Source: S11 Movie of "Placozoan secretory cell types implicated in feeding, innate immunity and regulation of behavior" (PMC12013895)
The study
The authors map secretory cell types in Trichoplax adhaerens (H1, Grell strain), a flat, millimeter-sized animal that crawls on surfaces and feeds on algae, and image secretion in live animals.

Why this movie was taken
To follow secretion in a live animal placed with Rhodomonas salina algae after one to three hours in seawater without algae. Red: LipidTOX, which stains intact granules of lipophil cells, a secretory cell type of the lower epithelium. Cyan: FM1-43, a membrane dye in the seawater, which also stains the contents of secreted granules; the paper describes cyan debris present at the start as algal remnants from an earlier feeding episode. Green: BZiPAR, an indicator of trypsin activity. Algae: autofluorescence (magenta in the caption, blue in the matching figure; blue to purple in the frames). One panel, confocal, 10X objective. Printed clock 0 to 321.56 s, about 1.3 s per distinct frame. Scale bar 100 µm.

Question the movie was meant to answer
Do the red, cyan, green and algal signals change while the animal is on the algae and, if so, where and when?

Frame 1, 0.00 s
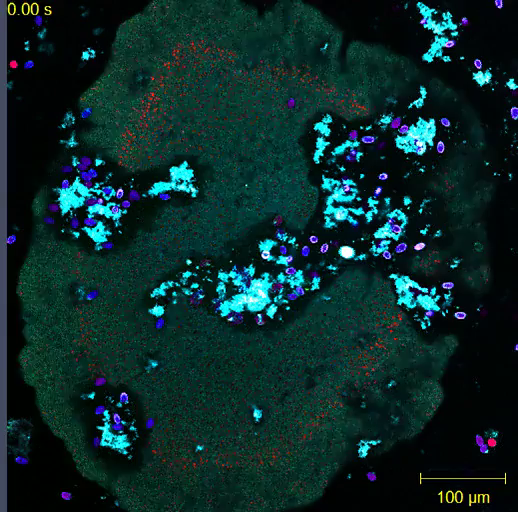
Trichoplax has no mouth or gut, so its lower epithelium does the feeding. In other work, ciliated cells glide the animal over algae and ciliary beating pauses for a meal; lipophil cells then release large granules that lyse nearby algae, whose phycoerythrin escapes, spreads and fades (PMC4558020). Gland cells are thought to supply most digestive enzymes (PMC12855814), although in situ work placed trypsin in lipophil cells (PMC6737977). This recording tests that sequence: FM1-43 should mark released granule contents, LipidTOX should be lost where granules discharge, and BZiPAR should brighten where trypsin acts.

At the start the animal already lies over food but shows no clear sign of new digestion. LipidTOX-stained granules form a broken band set well inside the margin, so lipophil cells there are loaded. Such cells normally populate the whole central zone (PMC6737977), so those nearer the food are probably out of focus, or were emptied earlier. Most Rhodomonas beneath the animal remain compact, some rimmed by FM1-43, among remnants of the earlier meal; one is already filled with dye and has probably lysed. BZiPAR gives only a dim, even signal, plus perhaps a speck in the central pocket. One frame cannot show whether gliding has stopped.

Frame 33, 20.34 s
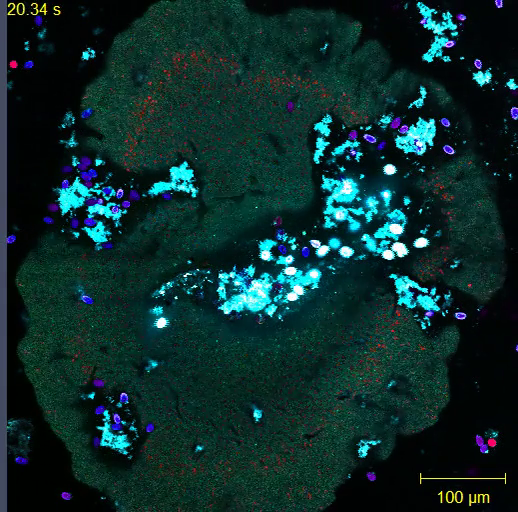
The animal has fired its attack: secretory cells discharge along the central pocket and Rhodomonas there begin to lyse within about a second. At 7.0 s soft FM1-43 clouds appear over the epithelium along the pocket's lower border; by about 8 s they line its upper border too, and by 9 s fine bright specks reach the right-hand lobe. The clouds fade by about 10 s, leaving puncta along the pocket's edge. This matches lipophil granule secretion in a companion recording, where clouds collapse into puncta before algae lyse, and the near-simultaneous release from separate places seen in other work (PMC4558020).

The first algae take up dye at 7.6 to 8.3 s. Eight or nine change from FM1-43-rimmed ovals to saturated cells by about 11 s, and roughly six more by 21 s, as expected if ruptured membranes let the dye reach their interiors. Side pockets show no comparable cloud and their algae stay compact, so the lytic agent acts locally.

The LipidTOX band persists, and granules bordering the pocket are not resolved, so the individual cells that discharged cannot be named. The animal stays over its meal while its margin reshapes and creases form, consistent with paused gliding.

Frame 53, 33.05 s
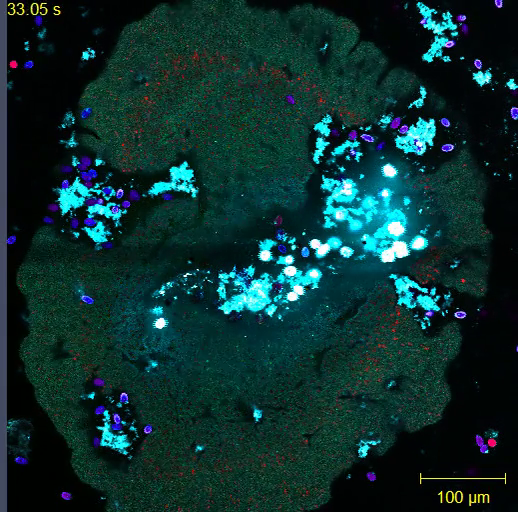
The killing burst has given way to the spread of released material, with the meal still held under the animal. Few new Rhodomonas lyse: one half-filled alga finishes filling with FM1-43, and a neighbour that had stayed compact begins taking up dye at about 31 s, so the lytic agent probably still acts within the pocket. Side-pocket algae remain intact.

FM1-43 haze thickens around the lysed cells, and from about 27 s a faint, lacy signal spreads over the epithelium at the pocket's far end, later also along its opposite flank. Algal lipids and secreted granule contents are probably seeping through the thin space beneath the animal, though glare from saturated algae adds to the haze.

LipidTOX fades in the lobe beside the most heavily lysed algae, largely gone by 31 s, while a patch just below it persists. These granules were hardly visible before about 10 s and came into view only as the lobe shifted, so the fade is better explained by the lobe moving out of focus again, with haze over it, than by discharge. BZiPAR shows only faint specks near the pocket, no clear rise in trypsin activity.

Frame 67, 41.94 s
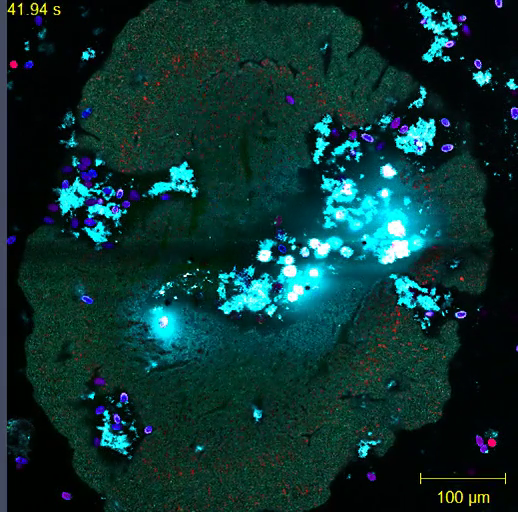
The lysed Rhodomonas are now spilling their contents into the space under the animal. A halo of FM1-43 grows around the isolated alga at the pocket's far end from about 36 s, and a second spreads from the central group by 41 s. Several cores shrink or lose saturation as the halos expand, and one saturated cell by the right-hand lobe disappears into haze. Such losses argue for leakage rather than glare alone, probably of membrane lipids and organelle fragments that bind the dye. The half-filled neighbour completes its filling near 38 s; side-pocket algae remain intact.

FM1-43 also brightens as a lacy pattern across the epithelium flanking the pocket, putting released material against the surface thought to absorb it; uptake is not shown.

A few narrow creases deepen in the upper epithelium, like the ventral infoldings that follow lysis in other work (PMC4558020). The straight dark band across the body at the level of the saturated algae is a detector effect, not lifting tissue. Resolvable LipidTOX granules in the upper band have fallen to less than half their starting number; those cells lie far from the dying algae, so defocus or fading is likelier than secretion. BZiPAR shows no firm rise, though bright FM1-43 could hide one.

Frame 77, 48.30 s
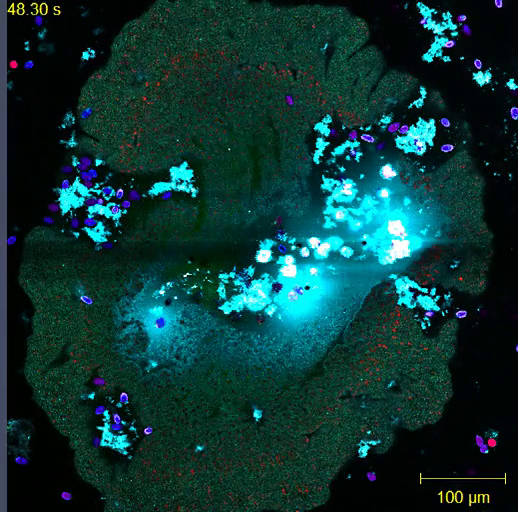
The lysed Rhodomonas are emptying, their dye-binding material is spreading along the epithelium, and the first trypsin activity appears. The isolated alga at the pocket's far end loses its saturated core from about 43 s; by 48 s only a compact autofluorescent body remains, while its FM1-43 halo becomes broader and dimmer. Two central algae follow from about 46 s. Material is therefore leaving the cells, while the remaining body is probably the plastid, whose pigments outlast the breach. Most other lysed algae stay saturated, so emptying is not synchronized with the killing burst.

BZiPAR begins to brighten at about 45 s between the old remnants near the pocket's far end, where FM1-43 scarcely changes, so the rise is not bleed-through. It starts roughly 38 s after the secretory burst: protein digestion lags membrane lysis.

FM1-43's lacy, granular signal now joins the two halos across the flanking epithelium, ending sharply at the fold beside the right-hand lobe. That fold may confine the digest, although dye coating the cell surface cannot be distinguished from uptake.

LipidTOX shows no clear new loss. Side-pocket algae remain intact.

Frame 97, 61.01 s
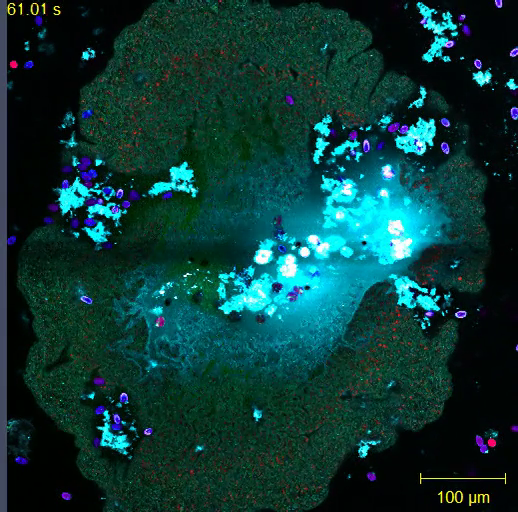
The digest is now bathing both flanks of the feeding pocket, trypsin activity is spreading at its far end, and individual Rhodomonas keep emptying one by one. FM1-43 halos at the far-end alga and central pair broaden and fade as a third central alga exposes its autofluorescent body at about 55 s. From about 53 s, granular FM1-43 spreads over the opposite epithelium, faint at first and extensive by 61 s. Near the far-end alga it resolves into branching strands, perhaps material caught in surface folds or mucus; uptake remains unproven. Fine strands also cross the right-hand fold, so I overstated how well it confines the digest.

The emptied algae change the spectral balance of their autofluorescence, starting with the far-end alga near 50–53 s. Water-soluble phycoerythrin may be escaping while chlorophyll remains.

BZiPAR keeps climbing between the remnants at the far end and forms a visible patch by 61 s; it also rises more faintly in creases and along the tip of the left side pocket. Trypsin is therefore active within a minute of secretion, before most lysed algae have emptied. LipidTOX bands persist. An intact alga in the upper-right side pocket rotates, showing local motion from ciliary currents or its own flagella.

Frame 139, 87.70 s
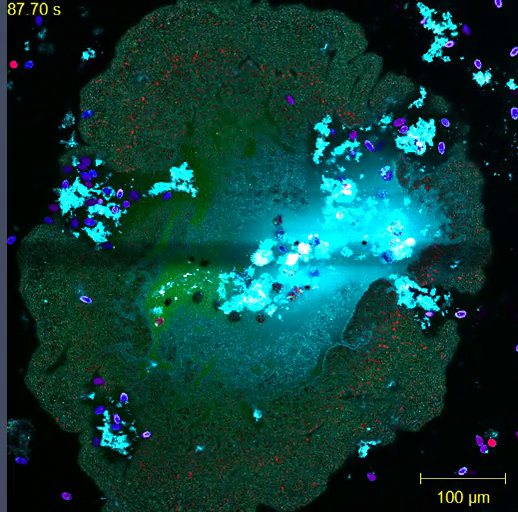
Trypsin activity intensifies well after the killing burst: lysis comes first and protein digestion builds behind it. BZiPAR, already a patch at 61 s, brightens steadily at the pocket's far end and takes in the surroundings of the emptied alga from about 67 to 70 s, forming a broad diffuse patch by 78–87 s. A weaker rise follows the pocket's upper margin toward the left side pocket. Gland cells probably released the protease (PMC12855814), although lipophil cells also express trypsin in other work (PMC6737977). The cleaved dye can diffuse, so the glow need not mark the source, and saturated FM1-43 could mask activity among the central algae.

Rhodomonas continue emptying singly. Several near the right-hand lobe lose their saturated cores from about 74 s, as does a central one by about 83 s, leaving autofluorescent bodies; a few remain filled.

FM1-43 extends farther over the upper flank and outlines the right-hand fold, while the branching strands beyond the far-end alga fade, through dispersal, uptake or a focus shift. The tissue itself is almost still, drifting less than 0.5 µm/s, as expected in a feeding pause. LipidTOX bands persist, and side-pocket algae remain intact, so killing is still local.

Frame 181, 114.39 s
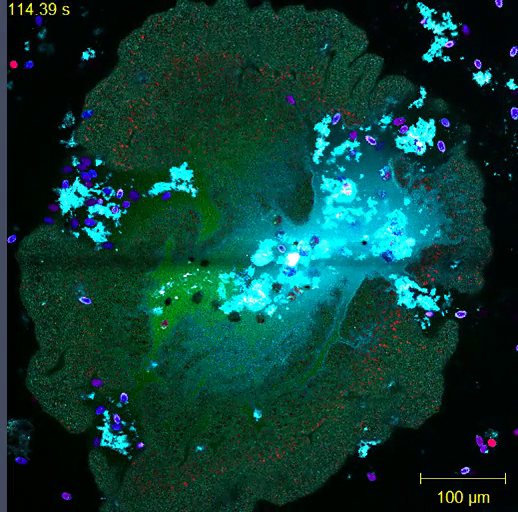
The animal is closing back down around its meal, and trypsin activity keeps spreading after most killing has ended. Tissue that had been nearly still begins to move at about 1 µm/s from roughly 100 s. Beside the upper flank, epithelium that was veiled by FM1-43 clears as a small dark patch from about 96 s, which grows into a lobe with an FM1-43-lined edge by 110–114 s. A similar patch joins the right-hand fold, leaving a narrow channel between them. The lower epithelium is probably pressing onto the substrate and displacing digest into furrows; uptake or a focus shift could contribute.

BZiPAR brightens at the far end and along branching channels, reaching the right-hand fold by 114 s, so cleaved dye, and perhaps protease, is moving through these furrows. Further algae lose their saturated cores, leaving essentially one, while FM1-43 haze declines.

The far-end alga, the first to empty completely, has now lost most of its autofluorescence, while intact algae under the same illumination barely dim. Its pigments have therefore escaped or been degraded; simple bleaching is a poor explanation. LipidTOX bands and side-pocket algae persist.

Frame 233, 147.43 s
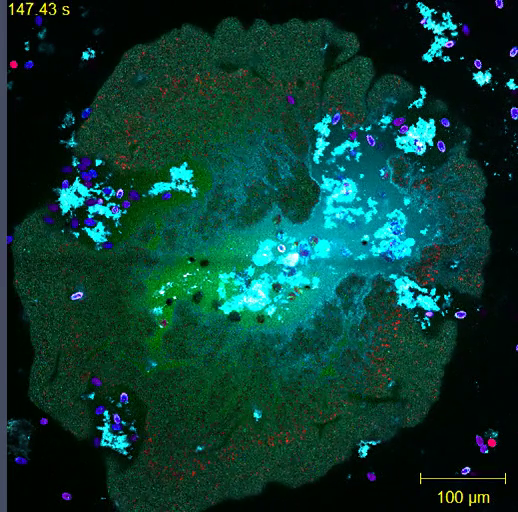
The animal is sealing off parts of its digest chamber while trypsin activity moves in among the dead algae. From about 120 s, dark epithelium spreads on both sides of the right-hand fold. The channel there narrows and, by 136-147 s, breaks into FM1-43-lined strands and isolated BZiPAR patches. The opposite flank follows from about 136 s, leaving a sharper pocket edge and a lacy FM1-43 network. The lower epithelium is probably settling onto the substrate, trapping digest between contact points; this pattern makes a uniform focus shift or uptake less sufficient as the sole explanation.

BZiPAR now extends from the far end around the central algae, as FM1-43 haze thins, so spread and unmasking may both contribute. Its branch toward the left side pocket breaks up, though signal persists inside that pocket, where algae remain intact. Either trypsin activity does not lyse them this quickly, or cleaved dye has diffused there without the protease.

The upper margin draws inward by roughly 20 µm while the left margin bulges outward, so the body is reshaping around stationary food. LipidTOX bands persist.

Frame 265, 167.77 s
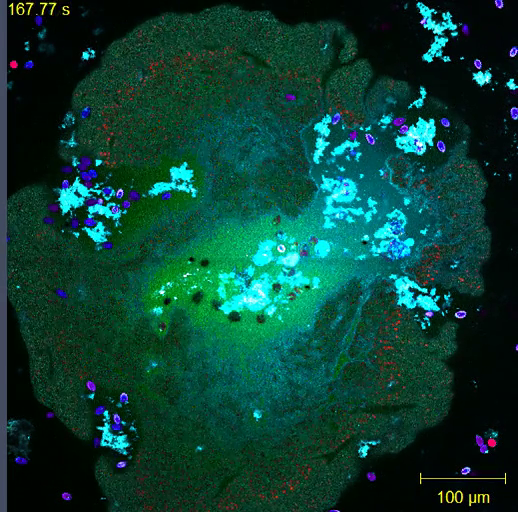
Trypsin activity now fills the feeding chamber while the animal spreads out over its meal. BZiPAR brightens steadily around the dead Rhodomonas, first along the pocket's upper side and lower edge, then toward the right-hand fold. It extends into areas where it was weak before, so fading FM1-43 haze cannot easily account for all of the rise; protease is probably still cleaving substrate as the product diffuses.

At the fold, the broken channel becomes a cleaner furrow with FM1-43-lined walls and BZiPAR inside, clearest from about 154 to 165 s, and dark epithelium consolidates beside it. Below the pocket, however, granular FM1-43 spreads over previously darker epithelium from about 150 s, so closure stays local and digest still seeps out there.

The upper, left and lower margins move outward with their persistent LipidTOX bands while the central algae stay put. This reverses the upper margin's retraction and suggests flattening rather than gliding. Most side-pocket algae remain intact.

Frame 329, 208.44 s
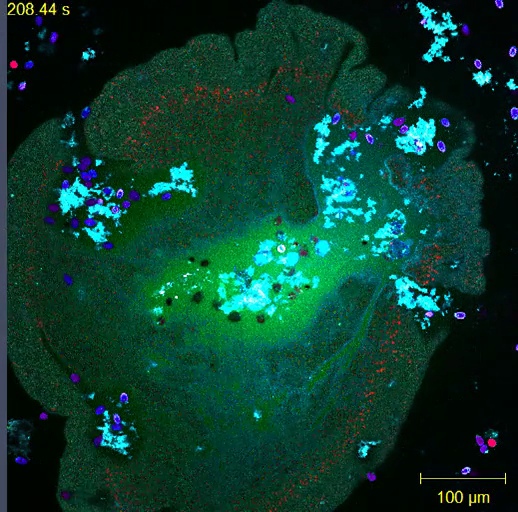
The animal is now working its digest mechanically: the epithelium shifts and refolds around food that stays in place, with tissue speeds rising from about 2 to 3 µm/s. The furrow at the right-hand fold stays open to about 181 s, disappears by 195 s, then reopens by 208 s as a longer channel carrying BZiPAR. Such cycling suggests contraction that pumps or mixes digest, resembling the churning described in feeding Trichoplax (PMC4558020), though flow itself is not resolved.

The upper-left and lower-right margins draw inward while the top and left side bulge outward, so my "flattening" was one phase of ongoing reshaping. The upper LipidTOX band moves inward with its tissue but persists.

FM1-43 streaks across the upper flank to about 195 s, then fades. BZiPAR remains strong in the chamber and grows more evident toward the right side pocket as FM1-43 haze thins, so spread and unmasking may both contribute. Many dead algae stand out dark against it, partly because the surroundings glow and partly because their own autofluorescence has fallen. Most intact algae have dimmed far less under the same light, so loss or breakdown of pigment, rather than bleaching alone, is the better explanation. Side-pocket algae remain intact.

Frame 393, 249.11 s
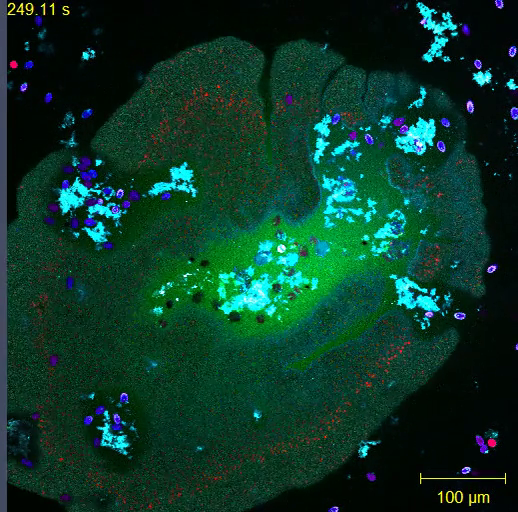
The animal keeps churning its digest, and the pocket becomes better defined as the surrounding epithelium reshapes. The furrow at the right-hand fold extends into a BZiPAR-filled arc beneath the pocket by about 222–229 s, then narrows and shortens to a single diagonal channel by 249 s. My earlier picture of a channel reopening in place was too simple: the fold itself shifts, probably as fiber cells and epithelial cells contract, carrying cleaved dye with it. FM1-43 haze below the pocket recedes over the same period, consistent with tissue settling and displacing digest, though uptake could contribute.

The upper margin draws in, then a lobe bulges out beside a deep cleft from about 229 s. The lower-right margin retracts while the lower-left edge spreads over old remnants. Food stays fixed, so this is still reshaping more than gliding.

BZiPAR strengthens in the right side pocket, yet the algae there stay intact, again separating protease exposure from lysis. Remaining FM1-43-filled cells fade. LipidTOX bands persist, so most visible lipophil cells evidently remain loaded.

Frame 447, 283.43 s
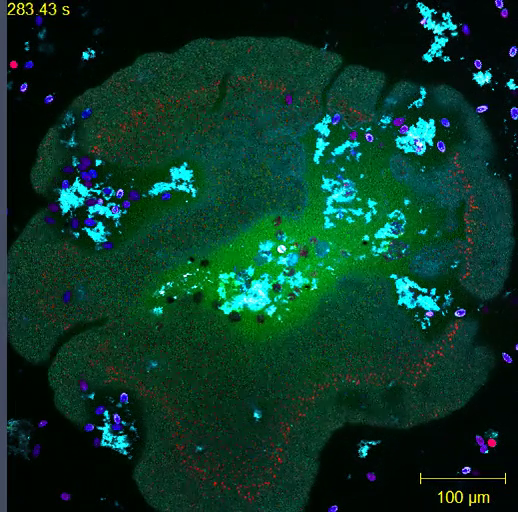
The animal is loosening the tight enclosure around its digest and its tissue starts to move as a coordinated sheet, so the sharper pocket I described at 249 s was another passing phase. The BZiPAR-filled furrow at the right-hand fold shortens, disperses into a diffuse glow by 266–272 s and disappears as the tissue smooths. The pocket's edges soften, its BZiPAR dims slightly, and FM1-43 haze returns across the upper flank. Probably the folds relax, letting digest thin out beneath the epithelium; defocus could contribute.

From about 260 s the left and lower margins draw in, uncovering old remnants and leaving the lower-left algae at the body's edge, intact. A notch then cuts into the left side while the upper cleft closes and the right margin advances roughly 25 µm. Much of the tissue, LipidTOX bands included, shifts at about 4 µm/s and turns counterclockwise, reaching about 1° per second near 280 s, past stationary food. Ciliary gliding has probably restarted as a turn, with contraction still reshaping the margin.

LipidTOX bands bend with the margin, and scattered patches on the right become a continuous line as lobes unfold. Lipophil cells there remain loaded, and earlier local LipidTOX losses may partly reflect folding.

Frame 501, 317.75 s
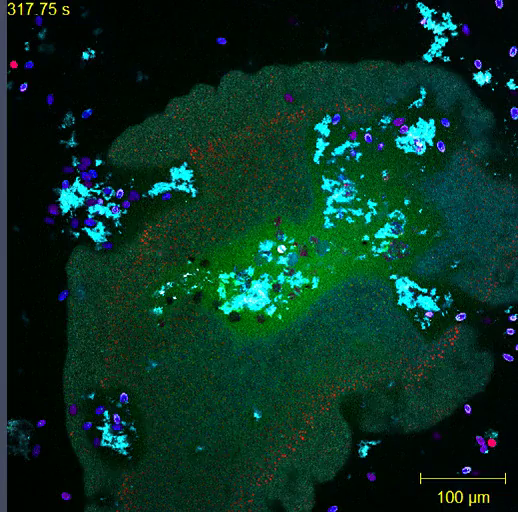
The animal travels off part of its food while still digesting the rest. After brief reshaping, in which the left notch closes and the margin re-encloses the side-pocket algae by 295 s, the left lobe withdraws from about 300 s. By 318 s the left edge has moved inward roughly 65 µm, the upper margin has also drawn in, and the right side has extended out of view. LipidTOX-marked tissue on both sides moves the same way past stationary food, fastest at about 5 µm/s near 304–311 s, so ciliary gliding is the likely cause, although contraction contributes: the lower body spreads and re-encloses the lower-left algae. By about 316 s the shift has slowed and become a clockwise turn of about 1° per second, opposite to the earlier turn.

The left pocket opens to seawater, its faint BZiPAR glow largely disappears, probably by washout, and its algae emerge intact. Around the dead central algae, where the epithelium still covers the digest, BZiPAR persists, so the body's enclosure evidently retains it. FM1-43 haze clears from the upper flank but strengthens across the right lobe.

LipidTOX bands travel with the tissue; no new lysis is evident.

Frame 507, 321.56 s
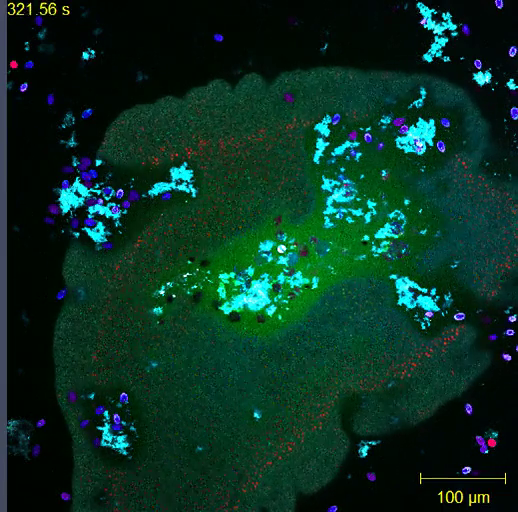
The animal pivots over its meal: travel has stopped and the body is turning clockwise about the food at about 1.2° per second. Tissue at the left moves toward the upper margin, the upper margin toward the right, the right lobe downward and the lower body toward the left, each at a few µm/s. This explains why the upper-left lobe and lower-left edge advance by up to 15 µm in under 4 s while the upper-right and lower-right margins draw back by roughly 10 µm. The LipidTOX bands on opposite sides therefore shift in opposite directions past stationary food, so the movement is a rotation rather than a simple reversal. Cilia probably drive it; in other work ciliary strokes change direction together when an animal turns (PMC4558020).

The exposed left pocket stays largely open, and its algae remain intact. BZiPAR remains concentrated over the dead central algae despite the turning, and FM1-43 haze thins somewhat over the right lobe.

At the end, lysis remains an early, local burst, followed by prolonged trypsin activity under the animal. LipidTOX-stained granules persist in the visible bands, so the recording does not identify which lipophil cells discharged.

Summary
Trichoplax feeds without a mouth or gut: its lower epithelium encloses algae and digests them outside the cells. In other work, lipophil cells lyse the algae and gland cells supply most enzymes. Here FM1-43 clouds, probably lipophil secretion, burst out along both sides of the central pocket at 7–9 s and faded by about 10 s. Eight or nine Rhodomonas beside them filled with dye by about 11 s, and about six more by 21 s; side-pocket algae stayed intact. From about 36 s the lysed cells emptied one by one, and FM1-43-stained material spread under the flanking epithelium. BZiPAR rose from about 45 s at the pocket's far end, reached the right-hand fold by 114 s and filled the central chamber by 168 s. The tissue was nearly still from about 45 to 100 s, then folded and shifted increasingly, probably mixing the digest. From about 250 s it moved as a sheet, turning counterclockwise, shifting off the left pocket from 300 s, then turning clockwise by the end, while BZiPAR persisted centrally.

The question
Largely answered. FM1-43, BZiPAR and algal signals clearly change in the central pocket. FM1-43 marks secretion along the pocket's edge at 7–10 s, fills algae from 7.6 s (20.34 s frame), spreads (48.30 s frame), then declines. BZiPAR rises from about 45 s, roughly 38 s after secretion (61.01 s frame), and remains strong at 249.11 s; by the end it has weakened at the far end but persists centrally. FM1-43 glare could hide an earlier onset. Emptied algae change autofluorescence from about 50 s; the first is mostly dark by 114 s, while most intact algae barely dim, so bleaching alone cannot explain it. LipidTOX is unresolved: the bands persist, and resolvable granules drop by about a third, then recover, which points to focus or folding. The movie therefore shows where and when secretion occurred, but not which individual lipophil cells discharged.

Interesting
1. Lysis and trypsin activity separate in space and time. Algae died within seconds of secretion, before BZiPAR rose, and side-pocket algae stayed intact even where BZiPAR appeared. Killing probably needs a short-range or briefly active agent; feeding grooves turn acidic, perhaps through lipophil granules (PMC12855814). Confidence is moderate, because cleaved dye can diffuse without protease. Test: inhibit trypsin and score lysis; image a pH indicator during the clouds.

2. Algae fill nearly together but empty singly, over tens of seconds. Their autofluorescence first shifts spectrally, then darkens, perhaps as phycoerythrin escapes before chlorophyll is lost. Confidence is high for the staggered emptying and for darkening beyond that of most intact algae, low for the pigment explanation. Test: spectral imaging of single algae.

3. The body may act as a temporary, adjustable stomach. Furrows carrying BZiPAR opened, moved and closed (114–272 s), and BZiPAR faded when the left pocket opened to seawater (300–318 s) but persisted under the body. Confidence is moderate for retention, low for pumping. Test: track inert beads in z-stacks, with and without contraction blockers.

